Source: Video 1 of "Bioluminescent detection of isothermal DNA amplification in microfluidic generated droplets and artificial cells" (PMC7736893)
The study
The authors put a cell-free reaction into small aqueous droplets. LAMP copies a chosen DNA sequence at constant temperature; BART turns the pyrophosphate released by DNA synthesis into ATP and then, through luciferase, into light.

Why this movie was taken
By its caption and file order it is the control without DNA template, with primers for the NOS terminator sequence. Droplets (target diameter 500 µm) in mineral oil sit in a row in fluorinated plastic tubing (inner diameter 0.5 mm), heated to 60 °C. Single view: the grey image is an illuminated picture taken beforehand; the colour overlaid on it is photon counts from the droplets. No clock, colour key or scale bar is visible in the frames supplied. The supplement gives one frame per 10 s, but lists 60 frames (600 s) for this video, whereas the file has 180, the number listed for the with-template video; the identification and total duration are therefore not certain.

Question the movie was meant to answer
How does light output from each droplet behave over time during heating when no template is added?

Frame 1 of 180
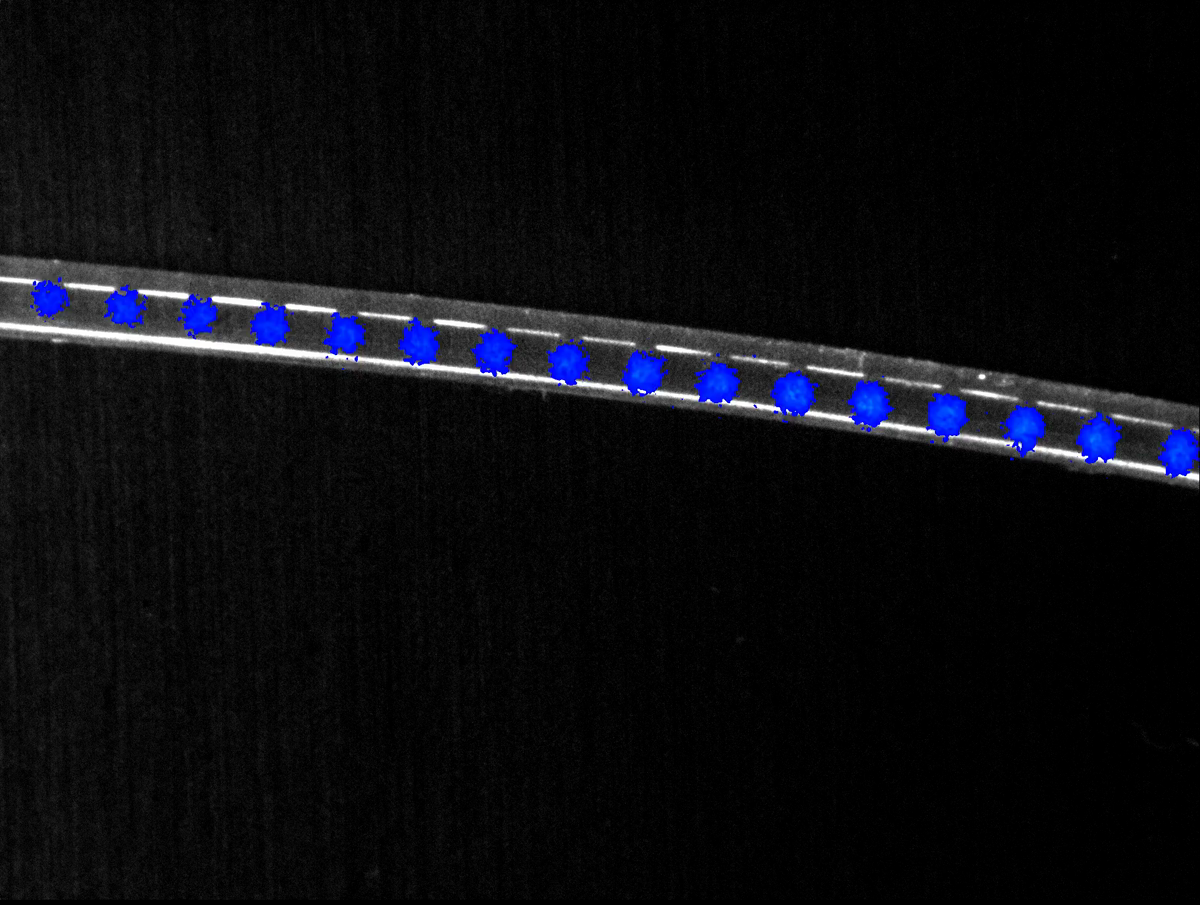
Each droplet in this row is a separate cell-free reaction, isolated from its neighbours by mineral oil. In LAMP, a strand-displacing DNA polymerase extends primers on the target, here the NOS terminator, and releases one pyrophosphate per nucleotide added. In BART, ATP sulfurylase joins that pyrophosphate to adenosine phosphosulfate to make ATP, which a heat-stable luciferase spends oxidising luciferin, emitting light. Brightness therefore follows the current supply of ATP rather than the amount of DNA accumulated. In tube LAMP-BART, amplification gives a burst of light followed by a sharp fall, whereas reactions without template start with a background glow that gradually decays (PMC2994769). This movie, the no-template control by its caption, asks whether any droplet departs from that background at 60 °C.

Luciferase is already working in all 16 visible droplets: each gives a compact patch of photon counts, while the oil gaps between them give almost none. The glow is graded along the row, weakest in the first few droplets and strongest in the downstream half, and the ragged patch edges fit sparse photon counts. Light this early need not mean amplification: in tube reactions the starting glow came mostly from luciferase using the dATP supplied for DNA synthesis, with perhaps a little contaminating ATP or pyrophosphate (PMC2994769). One frame cannot separate these sources or show whether template is absent.

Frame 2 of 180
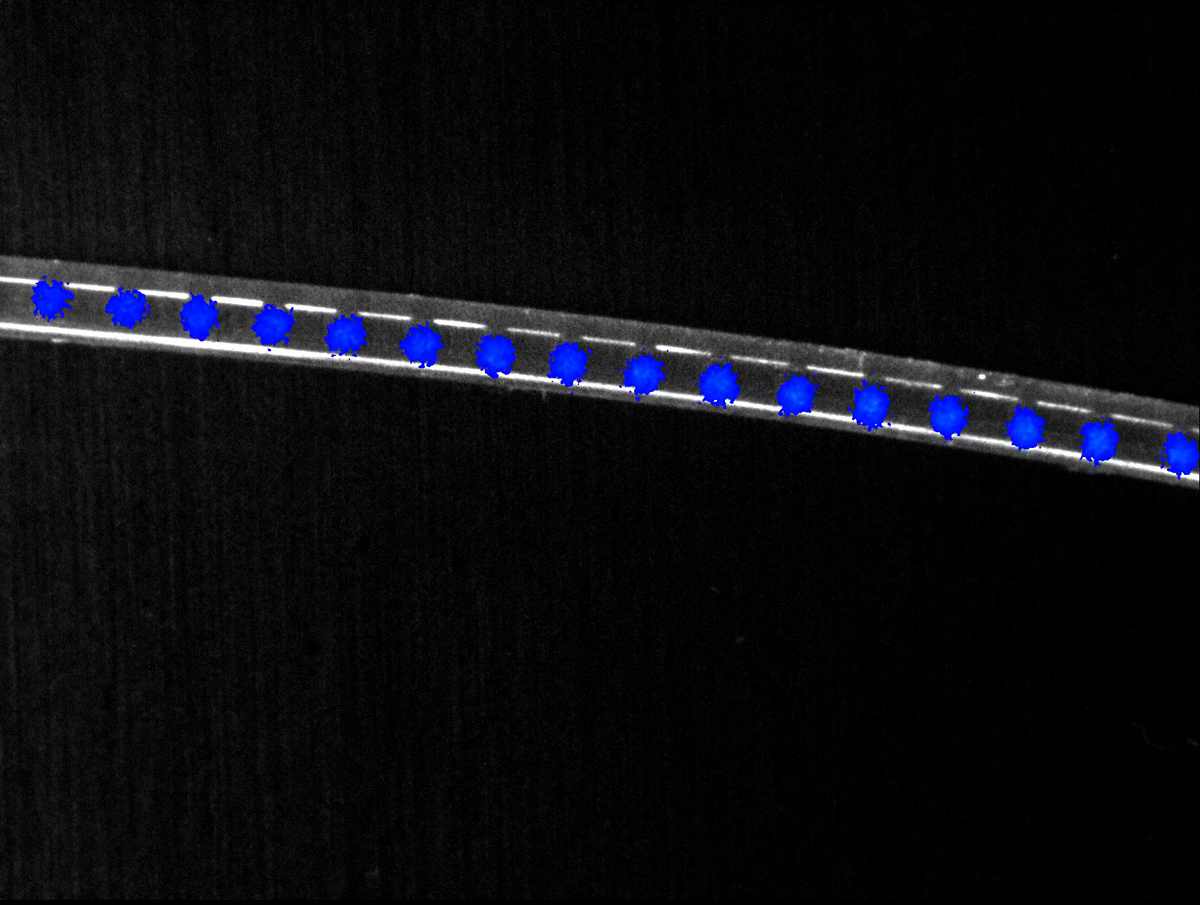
Luciferase keeps emitting in all 16 droplets over this one-frame step, nominally 10 s, but output along the row starts to even out. The eight downstream droplets, which were the brightest, each lose a little light, while the first few upstream droplets give slightly fuller patches. The downstream excess persists in weaker form. The ragged edges of single patches still change at random, as expected when few photons are counted, but that scatter would not lower all eight neighbours together.

The persistence of the emission shows that the starting light was not a momentary flash, so luciferase is probably drawing mainly on a large background supply such as dATP. The downstream fall could reflect a trace of ATP or pyrophosphate being used up there, or the row's temperature still settling; the frames report neither. No droplet brightens sharply, so there is no sign of a BART burst, although amplification could still be too small to detect this early.

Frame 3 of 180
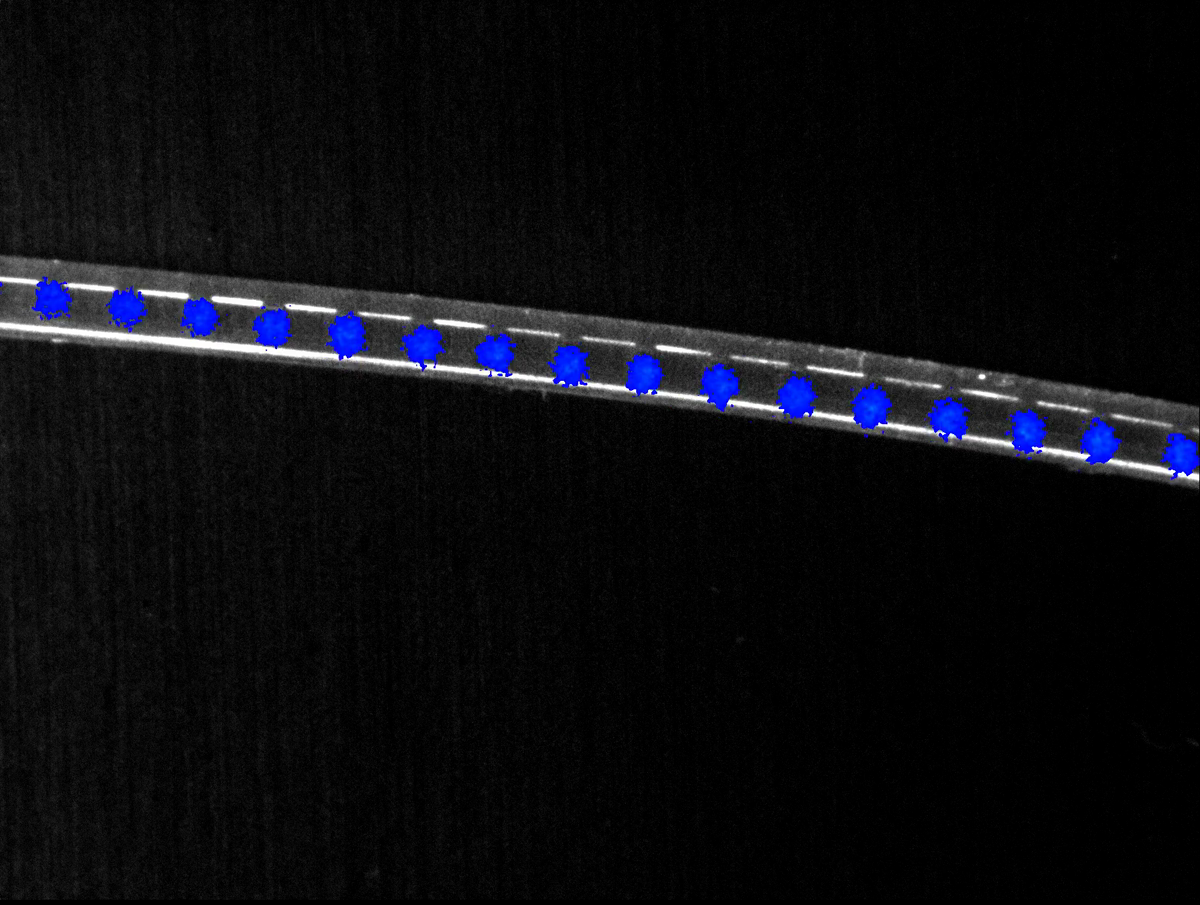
Luciferase output falls across almost the whole row in this nominal 10 s, most strongly in the downstream half that began brightest. That half loses about a fifth of its central signal as displayed, so its excess over the upstream droplets is now much smaller. The fifth droplet is the exception and holds its level. A few counts at the upstream edge of the view, one droplet spacing before the first patch, probably belong to another droplet just outside it.

Over these three frames, the light has therefore relaxed toward a lower, more even level rather than staying constant. A shared fall of this kind fits an initial transient, such as traces of ATP or pyrophosphate being spent, or luciferase responding to uneven warming along the tubing; neither is measured here. The glow that remains fits a steadier background supply. None of this shows whether template is present, because amplification may simply not have become detectable yet.

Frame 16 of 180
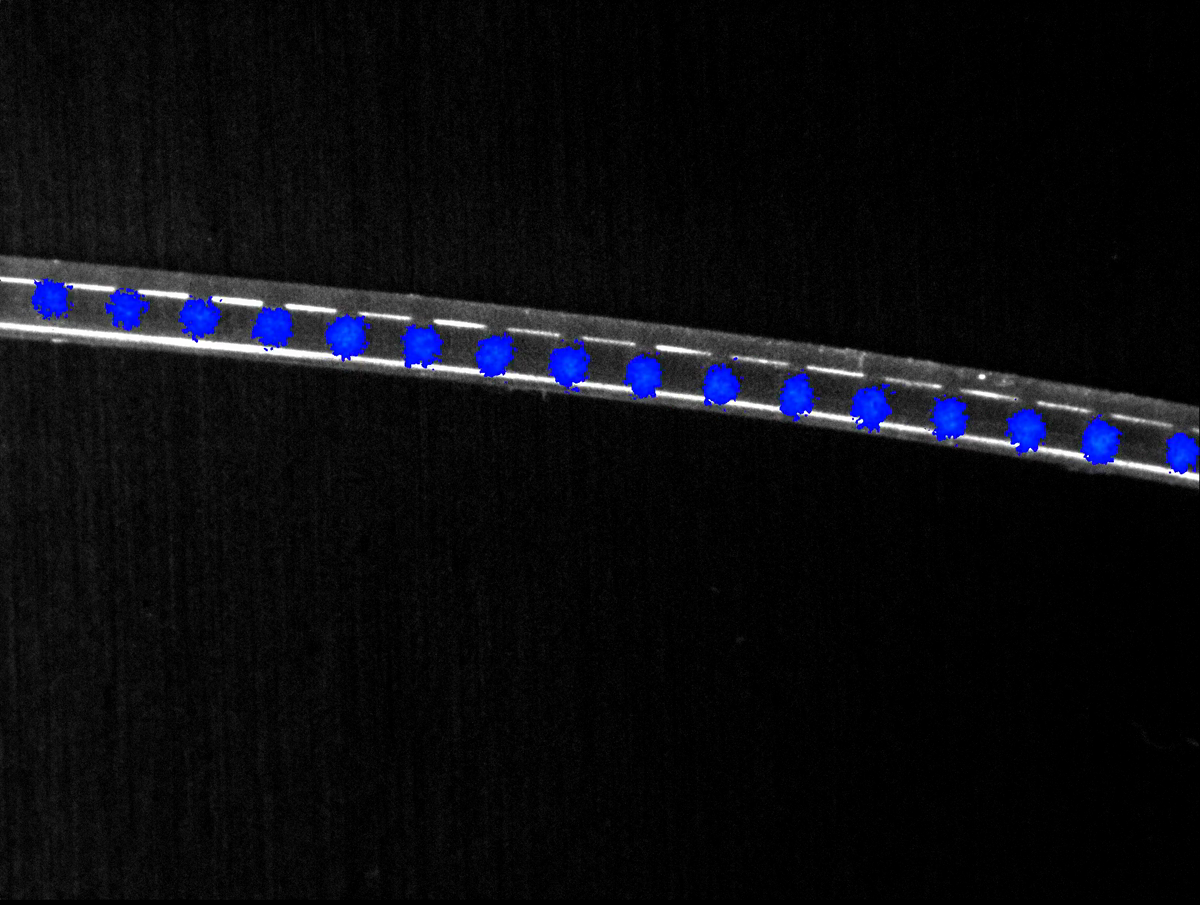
Luciferase settles into a low glow in most droplets, but the fifth and next-to-last begin to make more light than their neighbours. After the early fall, 14 droplets stay close to one level over these 13 frame steps, nominally 130 s. The fifth and next-to-last climb progressively instead, and by the end their patches are roughly a tenth larger than the average of the others. The droplets hold their spacing without merging, so each remains a separate reaction.

In the 14 steady droplets, luciferase is probably using mainly dATP, helped by recycling: it splits ATP into AMP and pyrophosphate, which ATP sulfurylase can return to ATP while adenosine phosphosulfate lasts. In the two climbing droplets ATP supply or luciferase activity must be rising, and the cause is not visible. No burst has appeared by about 2.5 min, nominally. In the companion with-template row (Supplementary Video 2), every droplet peaked by about this point in the recording, so the difference already favours absent template, provided heating began at a similar time before each recording.

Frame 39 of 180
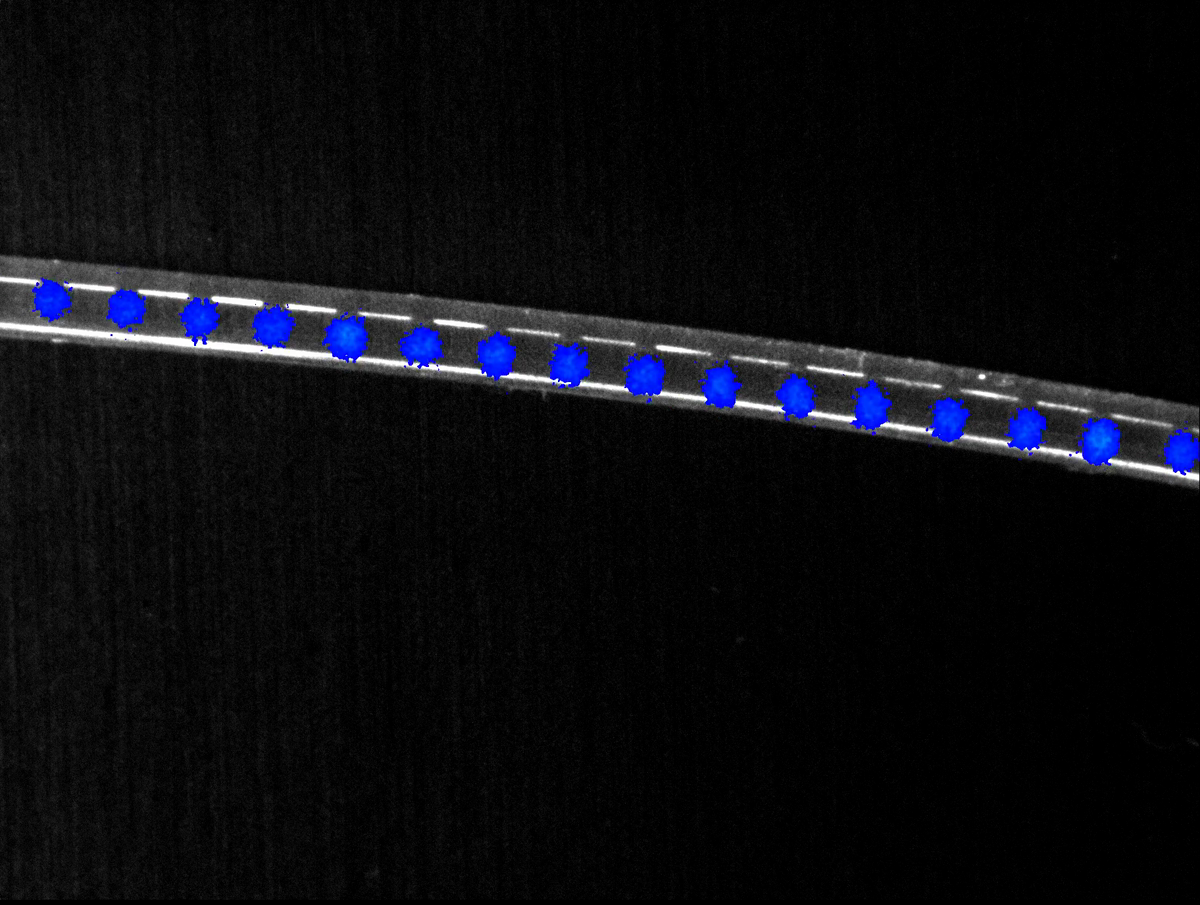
The fifth and next-to-last droplets keep raising their light output through these 23 frame steps, nominally 230 s, while luciferase in the other 14 stays near its background rate. By the end the two patches are about a quarter and a fifth larger than the average of the rest, roughly twice the excess they had 230 s earlier. The first few upstream droplets remain the dimmest, so a weak gradient along the row persists beside this separate behaviour of two droplets.

Both began this climb from about the level of nearby droplets, so holding more reaction mix cannot explain it alone. ATP supply is probably rising in them, perhaps through slow nonspecific DNA synthesis or through less loss of ATP or luciferase than in their neighbours. In earlier BART work, nonspecific synthesis released pyrophosphate slowly and non-exponentially, without the sharp switch-off of a true target (PMC2994769).

No BART burst has appeared by nominally 6.3 min, which agrees with absent template but does not yet exclude late amplification.

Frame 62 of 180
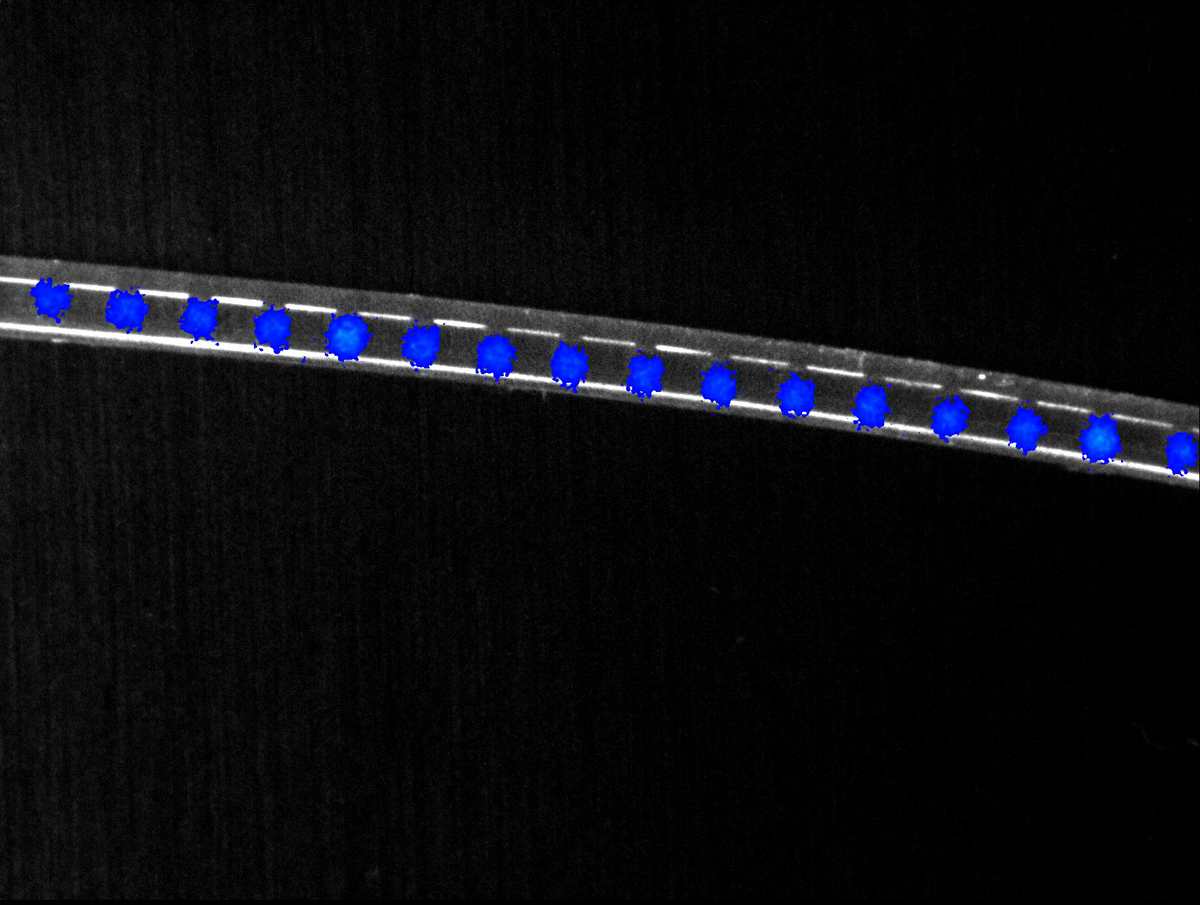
The fifth and next-to-last droplets go on brightening over these 23 frame steps, nominally 230 s, while the other 14 rise only very slightly together. The two patches are now about a third and a quarter larger than the average of the rest. Their lead grows by roughly steady increments rather than by doubling, so any pyrophosphate release behind it is not following the exponential course of target LAMP.

At nominally 10.2 min, neither an ATP surge nor the fall that follows a BART burst has appeared in any droplet. In the companion recording of 60 frames (Supplementary Video 2), all droplets burst within the first 2 to 3 min and had gone almost dark by about 7 min. That is what template should produce, so the listed lengths of the two videos were probably exchanged and this row is very probably the no-template control. The two climbing droplets then become the main departure from background: slow nonspecific synthesis or a gradual shift in their ATP balance fits better than rapid target amplification.

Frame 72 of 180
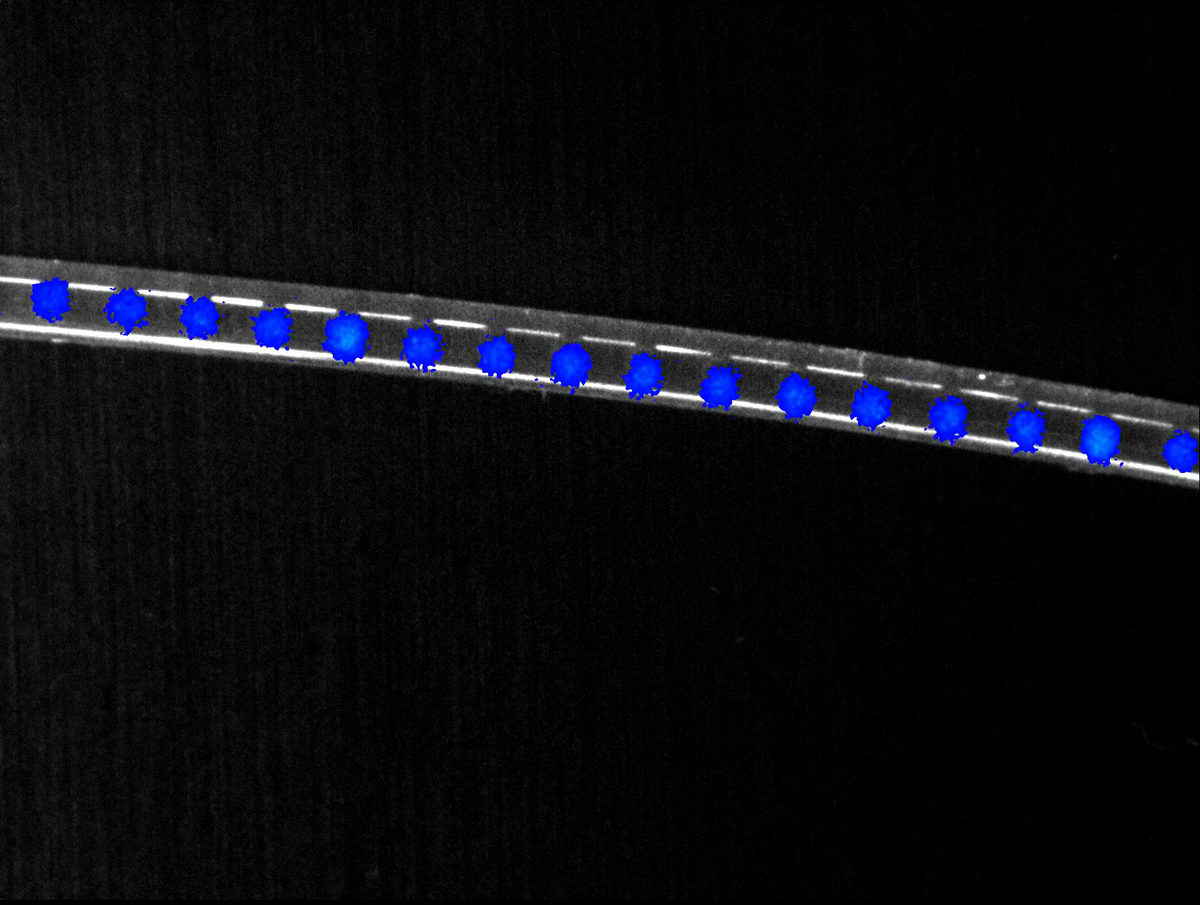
Light output still edges upward in the fifth and next-to-last droplets over these 10 frame steps, nominally 100 s, while the other 14 stay at background apart from flicker. The lead of the two grows by only about a tenth in this time.

That pace is informative. In established LAMP reactions generally, product can double in about a minute or less, and in the companion with-template row the glow went from background to its peak in about as long as this interval. A gain of a tenth in 100 s is far slower, so the two droplets are not undergoing normal target amplification. Slow nonspecific pyrophosphate release, or a drifting balance of ATP use and luciferase activity, would fit. If a few template copies were scattered among the droplets, those droplets would be expected to burst at different times; none has by nominally 11.8 min. This supports a no-template control, but cannot exclude amplification that becomes detectable later.

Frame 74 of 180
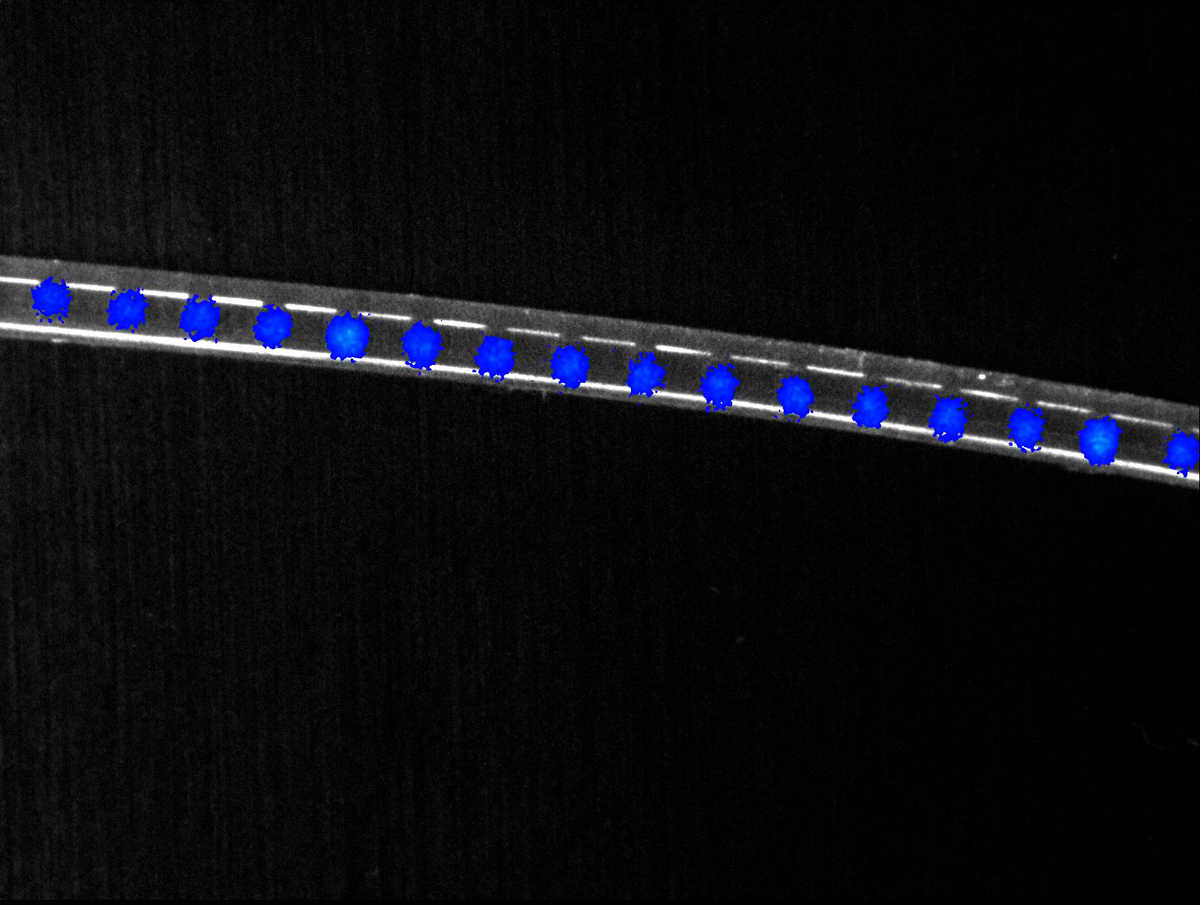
Luciferase holds its rate in all 16 droplets over these two frame steps, nominally 20 s. Most patches become slightly dimmer together, but by no more than the row's usual frame-to-frame flicker, and the fifth and next-to-last droplets remain clearly the brightest.

An interval this short is a weak test for amplification, since even fast LAMP would probably raise its product by only a fraction in 20 s, and the slow climb of the two bright droplets could not show over so few frames. It does show that no droplet has started a steep flare or an abrupt loss of light by nominally 12.2 min. The result remains compatible with absent template.

